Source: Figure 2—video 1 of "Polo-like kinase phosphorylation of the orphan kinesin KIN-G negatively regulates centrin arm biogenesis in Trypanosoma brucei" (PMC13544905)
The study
The authors ask whether TbPLK phosphorylates KIN-G, a motor protein of the parasite Trypanosoma brucei, and whether this changes how KIN-G interacts with microtubules and works in the cell.

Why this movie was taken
It is the KIN-G-only condition, without TbPLK, for comparison with movies in which active or kinase-dead TbPLK is present. There are no cells. Purified recombinant wild-type KIN-G (unlabelled, so not visible) is settled on a glass coverslip in a flow chamber, the chamber is washed, and Taxol-stabilised microtubules made from porcine brain tubulin are added in buffer with ATP. Red is rhodamine-labelled tubulin, so the red filaments are microtubules. Single panel, confocal microscope, one image every 5 s. The printed clock runs from 02:00 to 09:00, read as min:s; the protocol gives a 2 min incubation with microtubules before observation. The caption gives a 10 µm scale bar, but none is visible in the two frames checked.

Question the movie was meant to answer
With KIN-G alone on the glass, do microtubules attach to the surface, and do those on it move or stay still over time?

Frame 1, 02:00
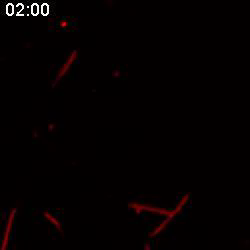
This is a gliding assay, the inverse of a kinesin's usual job. In a cell, a motile kinesin couples ATP hydrolysis to steps along a microtubule; here unlabelled KIN-G is held on the glass, so a working motor should push the filament instead. If enough motors grip a microtubule and cycle together, it should slide along its own axis; if they bind without productive stepping, it should stay put. Taxol suppresses growth and shrinkage, so displacement of a whole filament would point to transport rather than tubulin turnover. With TbPLK absent, this condition shows what KIN-G does unaided.

After the 2 min incubation, a sparse set of rhodamine-labelled microtubules lies in the focal plane. Their mostly straight, sharp outlines suggest they are held at or near the surface, probably by KIN-G, although nonspecific sticking to glass cannot be excluded. Two filaments meet at a junction in the lower field, and a separate one in the upper field dims toward one end, perhaps because that end is lifted out of focus. The small spots are probably short fragments or tubulin aggregates. Much of the surface, including the whole middle of the field, carries no microtubules, so later arrivals there would be easy to recognise. One frame cannot reveal motion, and the uniform labelling hides filament polarity.

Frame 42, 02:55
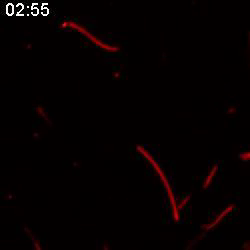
Surface-bound KIN-G is working as a motor without TbPLK: it is pushing microtubules along their own axes, the transport the first frame could not reveal. A long filament enters below the original junction, slides through it and by 02:55 has drawn its trailing end up to it. The junction's side filament slides across its partner and away. Filaments travel in different directions while several spots stay fixed, which argues against flow or stage drift. Another spot moves steadily, so it is probably a short gliding fragment.

A new microtubule appears in the upper field between 02:15 and 02:20, probably landing from solution, and then covers about its own length every 20 s. Its changing bends suggest that successive motors steer the leading tip and the rest follows. At the junction, one stub stays put as the rest of its filament leaves, suggesting breakage or two end-to-end filaments, with the stub held by inactive motors or bare glass. Without polarity marks, this movie cannot show which end leads. In polarity-marked assays KIN-G moves toward microtubule plus ends (PMC11633155), so the leading tips here are presumably minus ends.

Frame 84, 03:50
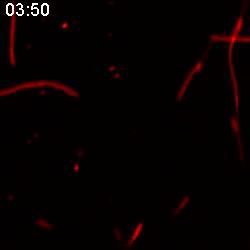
KIN-G keeps transporting microtubules steadily. The long filament leaves the old junction and glides to the opposite edge at nearly constant speed, bending into a smooth arc as its tail follows the tip. Shorter filaments move at similar rates, so speed is probably limited by the motor's stepping cycle rather than by how many motors grip each filament. Neighbours travel in opposite directions, as expected if each filament's own polarity sets its course.

In the upper field, two microtubules meet and cross without stalling, and the earlier arrival slides over a fixed spot and departs, leaving the spot behind. Such obstacles evidently do not stop a filament driven at several points. The abandoned stub still has not moved, supporting local trapping rather than general loss of motor activity.

Recruitment continues: a long, unevenly focused microtubule appears near the crossing by 03:50, too suddenly to have glided in, so it is probably settling from solution.

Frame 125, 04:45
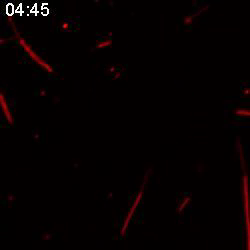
KIN-G sustains transport without a visible slowdown, and microtubules of very different lengths advance at nearly the same rate: the long one along the edge, the medium one beside it and a very short one crossing the upper field. This strengthens the earlier inference that speed reflects the motor's cycle rather than the number of motors engaged.

Dim stretches travel with the long and medium filaments and keep roughly constant length, so I would revise my earlier focus explanation: these are probably built-in differences, such as end-to-end joining of unequally labelled microtubules or a single filament continuing beyond a bundle. They are not reliable polarity marks, since the long filament had a dim stretch at its front too.

The arched filament glides out while new ones glide in on the same side. They arrive already moving, so active motors probably cover the glass beyond the imaged field as well. A short microtubule, apparently the abandoned stub, stays fixed amid this traffic, again indicating local trapping.

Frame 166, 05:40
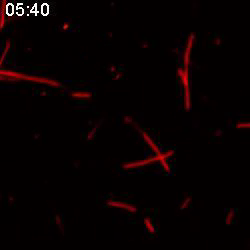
KIN-G is still driving brisk transport without TbPLK, and the surface grows busier as landings and arrivals outnumber departures. One microtubule appears whole between 04:55 and 05:00 well inside the field, so it probably settled from solution, and it glides off at the speed of its neighbours. By 05:40 it is crossing the filament coming from the upper left. A short filament passes over that filament's dim tail in the opposite direction, and none of them stalls.

Another microtubule curls into a tight hairpin on entering and leaves by the same side. Taxol-stabilised microtubules are stiff, so motors behind the tip are probably pushing it round after the free end was caught off axis. This is a change of path, not motor reversal.

One filament's dim trailing segment separates around 05:00–05:10 and then appears to glide along its own course, supporting end-to-end joining or bundling over focus as the cause of dim stretches. The stub remains trapped.

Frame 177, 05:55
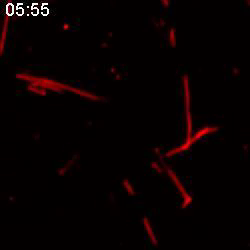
KIN-G keeps its microtubules gliding, and crowding now turns simple crossings into collisions that redirect some of them. A lower, rightward-moving filament meets a short one around 05:45, bends sharply, and by 05:55 glides down the line the short one had occupied as that filament leaves the opposite way. Its leading tip was probably deflected along its neighbour, then captured by motors on the new heading while the rest followed.

The vertical microtubule's tail advances steadily, yet its tip has not clearly passed the filament it met by 05:50. It may be bending along that filament or briefly held there. Just beyond, a short microtubule arriving from the right overlaps the same filament, which probably explains the brighter stretch.

Beside the long filament at upper left, one companion travels with it while a short microtubule slides past in reverse, consistent with polarity setting direction. The diagonal filament has now reached the trapped stub, which still has not moved; whether it crosses is unresolved.

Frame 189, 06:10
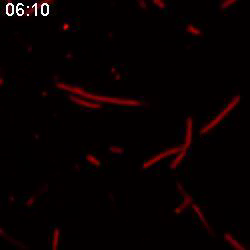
KIN-G keeps cycling through heavy traffic, and the two unresolved encounters now end in passage. At the central junction, the vertical microtubule was probably steered rather than held: its tail keeps its pace while an arm emerges toward the lower left, and vertical part plus arm keep nearly the same length from 06:00 to 06:10. The alternative, that it forms the shorter arm beside this one, fits its earlier length less well. The filament it met slides out the opposite way at similar speed, as expected if polarity sets direction.

The diagonal microtubule crosses the trapped stub by 06:00 and continues, its dim tail following, so local trapping does not block a filament gripped by other motors. The stub looks slightly longer at 06:10, too brief a change to call release.

At upper left, the long filament and companion travel together while the short one exits in reverse. Two short microtubules near the top also pass in opposite directions, and newcomers enter at the lower edge.

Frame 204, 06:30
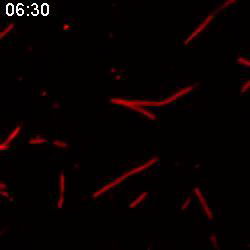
KIN-G carries microtubules along at a remarkably uniform speed. Over these 20 s, the long central filament, the short one beside it, the two fragments to the left and the vertical newcomer from below all advance by about the same distance, despite several-fold differences in length and different headings. This is the strongest support so far for a speed set by each motor's cycle.

At the central junction, the vertical microtubule's tail follows the bend into the longer arm by 06:20, confirming that it was steered, while the short arm glides off as a separate filament. The upper long filament bends at its tip around 06:20–06:25; the bend then stays in place as the filament slides through it, so motors on the glass probably hold the path. Its companion runs overlapped with it, then veers off the other way, so the two were not firmly bundled.

The stub's apparent lengthening at 06:10 was probably a short fragment, which glides away by 06:20, either passing over the stub or breaking from it; the stub itself remains trapped.

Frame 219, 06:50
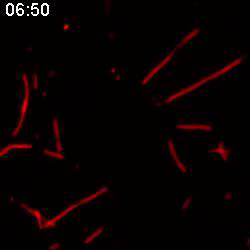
KIN-G still drives fast, even gliding, and this interval shows how its microtubules change course without slowing. The upper long filament, the one that bent at its tip, has slid completely through its stationary bend and is straight by 06:50. The bend therefore belonged to the path, probably held by motors on the glass, and was not a permanent kink in the lattice. Its former companion, which had veered off the other way, swings from a diagonal to a nearly horizontal heading as it glides. The long newcomer at left curves upward, with a short companion separating beside it.

Encounters have mixed outcomes. Left of centre, a fragment reaches the curved newcomer around 06:45 and apparently overlaps it by 06:50, so it may have been steered along it. Two fragments arriving at right now cross. The lower long filament meets two oncoming microtubules, one sharply bent, but who deflects whom is unresolved.

The diagonal filament that came in from the upper right carries its dim stretch along with it, again favouring a built-in difference over focus. The stub remains trapped.

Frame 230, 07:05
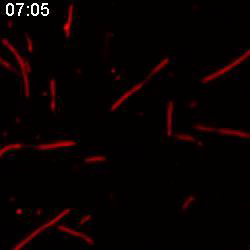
KIN-G keeps gliding fast and evenly. The two long upper-right microtubules run almost antiparallel, yet each advances by about the same distance in 15 s, so polarity sets their direction without affecting their speed.

Several encounters resolve. At lower left, the long filament holds its line while the formerly bent one straightens, crosses it by 07:00 and clears it by 07:05; the long filament was therefore not the one deflected. At right, a small upward-moving fragment meets the horizontal microtubule, and a similar fragment then glides back along that filament's track, so its tip was probably turned there. The fragment beside the curved left filament peels off slightly but keeps pace, supporting steering along it.

At far left, a microtubule follows the same curve as its leader, joined by a faint dim link, again suggesting end-to-end joining. A newcomer from the top slides over a fixed spot. A gliding speck reaches the trapped stub, making it look longer, as at 06:10; the stub itself stays put.

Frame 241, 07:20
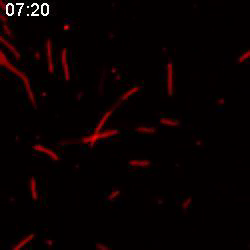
KIN-G keeps driving its microtubules at one shared speed. The crossing long filament, the short one below it and the small fragments all advance by similar distances, and nearly antiparallel neighbours near the top pass freely.

At far left, an incoming microtubule meets the rear of the departing curved one around 07:10. Its tip turns onto that filament's track, and by 07:20 its body follows round the bend. The tip was probably guided along the other lattice, then held on course by surface motors. Near the centre, by contrast, two tips meet at 07:15 and the filaments cross by 07:20 without stalling.

The left-hand follower veers away while the faint stretch stays behind its leader, so I would correct my earlier suggestion that the two were joined: the dim piece is the leader's own tail. A short microtubule appears whole at lower left between 07:10 and 07:15, probably landing from solution, and then glides upward. The speck has left the trapped stub, which remains in place.

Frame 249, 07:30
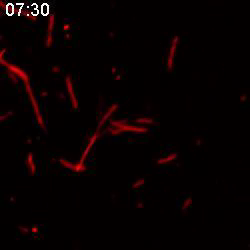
KIN-G keeps its microtubules gliding at one shared speed. Over these 10 s the long diagonal filament, the short horizontal one and the small fragment below it all advance by similar distances, while two neighbouring vertical filaments near the top part in opposite directions.

The head-on encounter right of centre ends in passage. The rightward filament meets an oncoming one at 07:25, and by 07:30 their overlapping ends form a fork, whose upper prong is probably the oncoming filament that has slid past. Neither appears to slow, so surface motors evidently keep driving both through the contact.

At far left, the redirected microtubule slides through its bend while the bend stays put, supporting the earlier view that motors on the glass hold the new course after the tip is turned.

The diagonal filament's tip has just met the curved one arriving from the left; whether they cross or one deflects is unresolved. The trapped stub remains fixed as other filaments glide around it.

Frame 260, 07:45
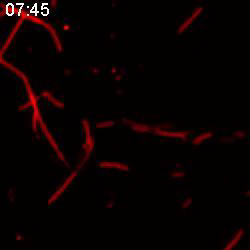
KIN-G carries its microtubules through several crossings without a visible slowdown, and the diagonal encounter left open at 07:30 ends in passage. By 07:35 the curved filament emerges beyond the diagonal one, and by 07:45 it has cleared it and glides away. The diagonal filament keeps its heading and pace, its dim stretch travelling with it, which again fits a built-in difference in labelling.

Right of centre, a short filament probably slides past the oncoming rightward microtubules and emerges on their far side by 07:45, though the tangle also includes fragments I cannot assign.

At upper left, a microtubule's tip reaches the departing vertical filament around 07:35, then turns down the track that filament had occupied, and its body follows in an arc. The tip was probably deflected along the lattice, then gripped by motors on the glass.

The long left filament holds its bend while a fragment peels away from it and two short ones reach it. Whether those two cross is unresolved. The stub remains trapped.

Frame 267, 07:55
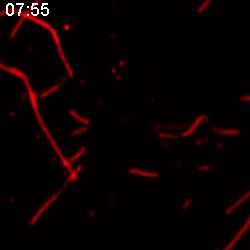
KIN-G keeps gliding at one shared speed: several filaments, a small fragment and both ends of the arched upper-left microtubule advance about equally in each 5 s step. That filament's tail draws into its bend as its tip moves on, so the whole polymer is being transported round a held path.

The two short microtubules at the long left filament have different fates. One crosses, with its bright part clear by 07:55. The other merges with the long filament, and a brighter stretch then moves up it, so it was probably steered along the lattice against the long filament's own direction. The long filament's tip now meets two short ones arriving from the right; the outcome is unresolved.

Right of centre, a microtubule's tip turns upward by 07:50 and back toward its old heading by 07:55, leaving an S-bend, probably as it found new motors after a deflection. At lower right, near-parallel filaments enter in opposite directions. The stub stays trapped.

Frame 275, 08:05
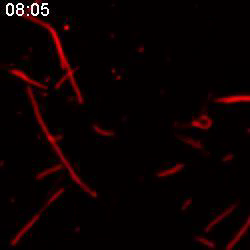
KIN-G keeps pushing its microtubules at one shared speed, but one is now driven into a tight loop. Right of centre, the filament with the S-bend curls at its front by 08:00 and is ring-shaped at 08:05, with nearly all its bright length taken up in the ring. Motors behind probably kept pushing after the tip was deflected or briefly held. In other gliding assays, hindered tips can produce such loops; whether this filament will circulate or escape is unresolved. A much fainter filament, seen alongside at 07:55, runs into the same spot: a dim stretch shortens toward the ring while an equally faint front emerges above it. It is probably a second microtubule crossing the ring.

The long left filament's encounter ends in passage: its tip emerges by 08:00 as both short microtubules cross. The lower one keeps its spacing behind a dim stretch, so it was probably the rear of a longer composite filament. The bright stretch rounds the left bend, supporting steering of the merged filament. A follower apparently leaves that bend straight ahead, so a leader's track does not bind those behind.

The arched filament crosses a short one without slowing, and the stub remains trapped.

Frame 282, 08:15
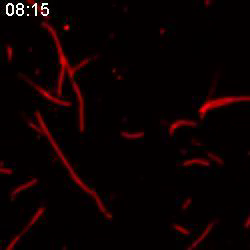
KIN-G frees the looped microtubule without any visible pause: the ring opens by 08:10, and by 08:15 a hooked filament glides leftward while a faint one extends upward from the same place. The hooked filament matches the looped one in brightness and length, so a single microtubule has probably turned right round. This is a change of path rather than motor reversal, since its own polarity still sets the push. The upward filament is only about a quarter as bright, so it is probably the second microtubule that had been crossing the ring.

In the upper left, a second microtubule that had been overlapping the arched one splits away on a new heading, and both keep advancing. Overlap there was therefore not permanent bundling, and motors on the glass probably set each tip's course. The short filament clears most of the arched one as it crosses.

The long left filament, its oncoming neighbours and the short central one all advance by similar distances. The upper neighbour emerges on the long filament's far side. Two lower-right filaments touch at 08:10 and part freely. The stub remains trapped.

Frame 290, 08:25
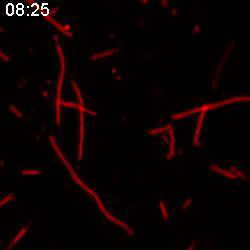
KIN-G pulls apart several overlaps at its usual shared speed. Right of centre, the thick leftward filament resolves into two microtubules: one continues left, while the other turns sharply downward through a fixed junction. Its tip was probably steered along the line left by the faint filament, which glides upward and is fully separate by 08:25. It keeps the same low brightness throughout, so it is probably a separate microtubule that crossed the ring rather than a piece broken from the looped one.

The hooked filament, still as bright as when it was looped, slides through its corner and points downward by 08:25, just as the short rightward one reaches its rear; that contact is unresolved.

In the upper left, the two arched microtubules separate completely, each advancing as fast as the long diagonal one. A rightward filament crosses both without stalling, so surface motors keep driving it despite two contacts. The fragment steered along the long filament exits at its rear, moving opposite to it. The stub stays trapped, while a short neighbour gliding past turns upward.

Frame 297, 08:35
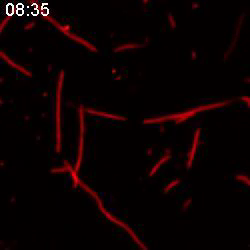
KIN-G keeps every identifiable microtubule gliding, and most advance about equally, so neither crossings nor paired contacts visibly slow the motors. The short rightward filament passes the hooked one's rear and meets the oncoming leftward filament as a fork at 08:30. By 08:35 it lies partly along that filament, making a brighter stretch, and both still advance. Opposite motion while overlapped fits a shared surface-motor drive, each heading set by its own polarity. The hooked filament, now free, turns toward the lower left and straightens, while the downward one slides clear of the fixed junction.

On the left, the rightward filament clears both formerly arched microtubules. The inner of those reaches the long diagonal filament by 08:30 and pokes through by 08:35. A short horizontal one has just met the diagonal's rear; its outcome is unresolved.

The upper-left newcomer slides over a fixed spot, which stays behind, and the stub remains trapped as its neighbour glides away upward.

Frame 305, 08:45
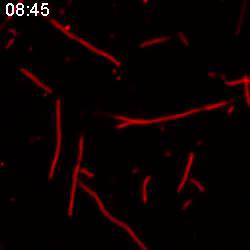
KIN-G carries two oppositely gliding pairs through complete or near-complete passage, with no sign that contact slows its motors. The long leftward filament's rear has cleared the first short rightward microtubule, which follows the long one's track and reappears behind it by 08:45. A second rightward filament meets its front by 08:40; the new fork is formed by the long filament's tip and this one's trailing end. Both ends have moved about as far as the vertical filament at left, so the motors keep driving each polymer along its own polarity during overlap.

On the left, the short horizontal microtubule crosses the diagonal's rear and the downward filament, which itself slides clear of the diagonal. The diagonal slips through a wavy path that stays put, probably held by surface motors.

Near the stub, a fragment crosses the downward filament's tip at 08:40, then swings onto a new heading, probably deflected by that contact. The stub itself remains trapped.

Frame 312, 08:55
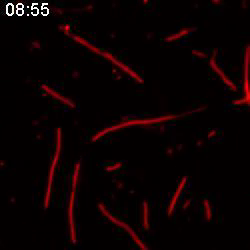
KIN-G still glides its microtubules at one shared speed as the movie nears its end: over 10 s the long leftward filament, the two near-vertical ones at left and a small fragment all advance about equally. The long filament crosses its second oncoming neighbour at 08:50, and its dim tail keeps its length, again favouring a built-in difference.

That neighbour's bright front emerges below the crossing at 08:50 but is gone by 08:55, leaving faint traces. It is too far inside the field to have glided out. It may have detached or lifted from the glass, although realignment along the long filament is possible.

At upper right, a leftward tip turns upward by 08:50, and by 08:55 its body probably forms the diagonal filament, fitting a deflected tip gripped by new motors. At lower right, the downward filament slides past the still-trapped stub, and the deflected fragment steepens its descent without slowing.

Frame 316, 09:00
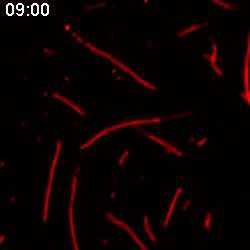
KIN-G still glides its microtubules at one shared speed in this final frame. The long leftward filament, the upper-left diagonal, the short one below it and the two near-vertical ones all advance about equally in 5 s.

The second oncoming filament has its bright body back below the long one, on the expected path. My suggestion that it detached for good was probably wrong: it may have lifted briefly, or the recording dropped its signal for one frame, although a fresh landing is possible.

At upper right, the diagonal follows its turned tip round the bend, confirming steering, and a short rightward fragment meets it there; the outcome is unresolved. A fixed spot stays behind as the upper-left diagonal's tail leaves, and the stub remains trapped.

Overall, KIN-G without TbPLK captures microtubules and, with ATP, transports nearly all of them for seven minutes without slowing, giving the baseline for the TbPLK conditions. This movie does not show its stepping direction, but polarity-marked assays found KIN-G to be plus-end directed (PMC11633155).

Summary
KIN-G held on glass acts as a working motor: it captures Taxol-stabilised microtubules from solution and, presumably using the supplied ATP, pushes them along their own axes. At 02:00 only a few filaments lay on the surface. By 02:55 they were clearly gliding in different directions while several spots stayed fixed, which argues against flow or drift. Microtubules kept arriving, some appearing whole inside the field (04:55–05:00, 07:10–07:15), and the total filament length on the surface rose about fourfold by 09:00.

Long and short filaments advanced at the same speed from start to end. Crowding from about 05:45 brought many encounters. Most filaments crossed freely, while some tips turned and their bodies followed round bends that stayed in place, probably held by surface motors. Right of centre, one microtubule curled into a compact ring around 08:00–08:05 and by 08:15 had glided out the opposite way with its brightness and length unchanged, while a much fainter filament crossed the same spot. One short stub stayed trapped throughout.

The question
With KIN-G alone, microtubules attach to the surface and nearly all of them glide. The answer on movement is clear: compare 02:00 with 02:55, then follow individual filaments through 07:20–07:55, 08:15–08:35 and 08:55–09:00. The stub and several spots are the exceptions; they stay put from early in the movie to 09:00.

The movie alone answers only partly whether KIN-G itself causes attachment, since it has no motor-free or ATP-free control. The companion movies help: after pre-incubation with TbPLK almost no microtubules settle, while with kinase-dead TbPLK many attach, some gliding and many staying fixed. Bare glass is therefore probably not what holds them here. Stepping direction cannot be read without polarity marks, but earlier work found KIN-G to be an ATP-dependent, plus-end-directed motor (PMC11633155), so the leading tips here are presumably minus ends.

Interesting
1. Microtubules of very different lengths glide at the same speed: in tracked moving filaments, median speeds of length classes differed by only about 5%. Speed may reflect KIN-G's stepping cycle rather than the number of engaged motors. The uniformity is clear; its cause is inferred. Varying motor density and ATP would test it, and single-molecule assays would test processivity.

2. Some tips turn along another microtubule (07:10–07:20, 07:35–07:45), while others cross. Contact angle and the spacing of motors near the free tip may decide which. The turns are clear; the cause is uncertain. Score outcomes by angle at different motor densities, with polarity-marked filaments. The free separation of overlaps argues against strong crosslinking here, which a bundling assay could check.

3. One stub stays trapped while neighbours cross it, and another KIN-G-only recording (Figure 3—video 1) holds several fixed filaments among gliding ones, so the trapped fraction probably varies between chambers. Inactive KIN-G or bare glass could hold them. Immobility is certain, its cause unknown. Labelled KIN-G, motor-free glass and improved surface blocking would help distinguish these.

